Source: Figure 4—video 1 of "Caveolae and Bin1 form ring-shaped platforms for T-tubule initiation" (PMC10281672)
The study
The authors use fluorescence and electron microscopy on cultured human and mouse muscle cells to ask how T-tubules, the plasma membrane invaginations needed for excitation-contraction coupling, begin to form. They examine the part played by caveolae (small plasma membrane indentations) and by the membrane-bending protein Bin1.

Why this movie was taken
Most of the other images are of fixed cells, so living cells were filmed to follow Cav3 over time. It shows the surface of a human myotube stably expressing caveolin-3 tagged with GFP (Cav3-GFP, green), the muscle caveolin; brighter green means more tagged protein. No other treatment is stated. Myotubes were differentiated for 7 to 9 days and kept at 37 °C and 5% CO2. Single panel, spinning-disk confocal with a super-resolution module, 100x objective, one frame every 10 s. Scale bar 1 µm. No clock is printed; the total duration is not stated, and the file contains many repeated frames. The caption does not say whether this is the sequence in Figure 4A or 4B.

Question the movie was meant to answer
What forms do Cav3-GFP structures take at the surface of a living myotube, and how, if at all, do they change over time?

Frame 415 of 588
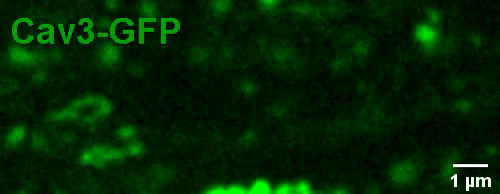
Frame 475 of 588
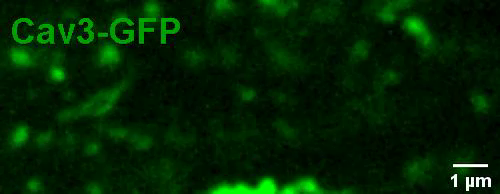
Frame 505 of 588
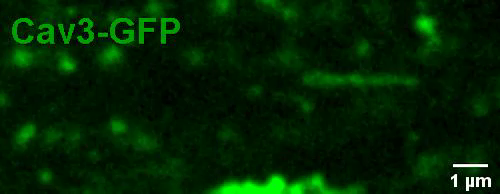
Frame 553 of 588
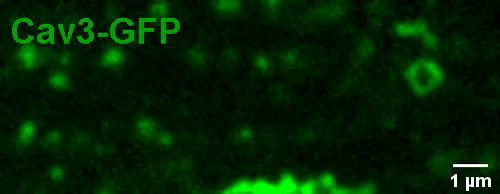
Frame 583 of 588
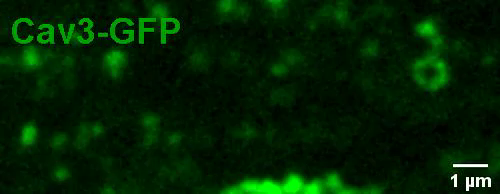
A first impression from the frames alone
The ring probably survives as a collapsed loop inside the strand, which argues against a closed round vesicle. Seen: the travelling strand is uneven. Its rear part is brighter or thicker than its thin front (499, 505), and a loop opens at that rear end (516) and persists (533) until it is the whole ring (549). Geometric inference: a closed sphere 0.8 to 1 µm wide would have to lose most of its volume to become a strand near the resolution limit, then refill within a few views. A flattened loop of tubule, or a compartment that can exchange fluid with the outside, avoids this. The brighter rear would then be two tubule segments side by side, and the dimmer front a single one. A vesicle with an unresolved flattened body remains possible.

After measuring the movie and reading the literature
A moving muscle-membrane ring stretches, flattens and reopens
In one living muscle cell, one caveolin-3 ring twice stretched into a strand and became a ring again, which is hard to reconcile with a filled, closed sphere, but in none of six views did the strand's brightness pass the test for two tubule walls lying side by side.

The deciding tests (a z-stack, a fluid dye, surface continuity) cannot be run on this movie, and the two-wall brightness test came out against the first reader in all six views.

The claim rests on one object. It stretched twice and returned to a ring both times (133-187 and 487-547). No other opened movie shows that full return (0 of 3), although one Cav3 ring was squeezed and rounded again, and two Bin1 loops closed from curved strands.

The strand is uneven. In the second stretch its rear is brighter in 6 of 6 views, but about twofold or more in only two, 2.8 at 487 and 2.1 at 499. In the first stretch the rear was brighter in only 1 of 4 views. A loop opens at the rear at 511, shuts at 517, half opens at 523, opens at 529 and is the whole ring by 547. The rear is the wide part at 505, 517 and 523, but the front is wider at 493, and the loop cannot be followed at 487-499.

Two walls against one predicts a twofold step lasting half the ring perimeter. At 499 the ratio fits and the length does not; at 517-523 the length fits and the ratio does not. The ring wall at 511 carries 796 units per pixel, so two walls should carry about 1590; ten seconds either side the rear carries 830-901. Front tails outshine the ring at 511 and 529, and other strands are as uneven. Brightness cannot count walls here.

The case against a filled sphere is better but inferred. Stretching one to 4.5 µm at equal area would cost 70-78% of its volume, while a disc 40-60 nm thick need lose little. Ring and strand have similar total signal. Yet the ring centre (9-27% of the rim) overlaps some modelled shells and is brighter than a thin torus, so it proves neither. A flat sac or open invagination fits best, at about 55%.

The paper already shows rings as flat surface platforms and dye reaching some Bin1 rings. It reports tubules from rings; Figure 4A ends at full stretch. The return, the travel and the reopening loop were not found there. Neurospora pouches are a known case of changing rings that are not spheres. What drives the stretching is untested.

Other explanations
(a) First reader's tubule loop, rear = two walls and front = one: about 12%. For: ratio 2.08 at 499; bright length 1.06-1.17 µm at 517-523, near half the later ring perimeter (1.03-1.12 µm). Against: 0 of 6 views meet both; ring wall at 511 is 796 units/px, so two walls should give about 1590, but the rear at 505 and 517 gives 830 and 901; the four latest ring views have wall 1127-1292, 2.3-3.0 times the front at 493-499, so density is not fixed; a 2.1 µm loop collapses to 1.05 µm, so most of the 4.1-4.7 µm strand at 487-499 needs another source. A closed torus would also change volume about twofold. Stretching can rescue this model, but then the step is no evidence for it.
(b) Flaccid or partly emptied vesicle with uneven Cav3: about 18%. Gives variable brightness and reopening; not separable here from a flat sac.
(c) Closed, filled round vesicle: about 8%. Needs about 75% volume loss and refilling within a few 10 s views; unlikely by osmotic reasoning (inference), not excluded by centre/rim signal.
(d) Tilt or focus change making one end brighter: about 5% as the whole account, but it may contribute to 487 and 499; a single plane cannot exclude it.
(e) Two objects mistaken for one: about 2%. Positions follow on through 475-553 and totals match, but 10 s gaps leave it possible.

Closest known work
PMC10281672 (source, opened in passages): nearest. Same rings and tubules, flat-platform topology and dye access; differs in not describing the strand-to-ring return, the travel or loop reopening. PMC7381618 (zebrafish T-tubules, opened in passages): early tubular and vesicular structures below the membrane in live fibres, and the question of surface connection; no Cav3 ring-strand return in the passages read. PMC10124863 (Neurospora prevacuolar compartments, opened in passages): ring or horseshoe shapes that change in seconds and are open pouches rather than closed spheres; other organism, organelle and marker, no strand. PMC10281668, PMC13408954 and PMC4637876: seen in search only, not opened. Lo et al. 2021 is cited in the source; one search did not return it and it was not read. What is left as new: one Cav3 object that twice goes ring to strand to ring and reopens a loop while travelling.

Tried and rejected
Column integrals with a global background were unstable (negative at 463) and were replaced by ridge profiles with local background. A step as a count of walls: rejected, since three other strands gave best-split ratios of 0.39, 1.66 and 0.55, as large as or larger than most of the finding's. Total signal as proof against a sphere: not decisive, since with a 0.8 µm optical section a shell loses only 16-22%, similar to the scatter. Dark centre as proof of a loop: rejected, since modelled shells overlap the measured range and thin tori fall below it. Repeated frames were handled by averaging each acquisition. Scripts in checks failed and gave no data.

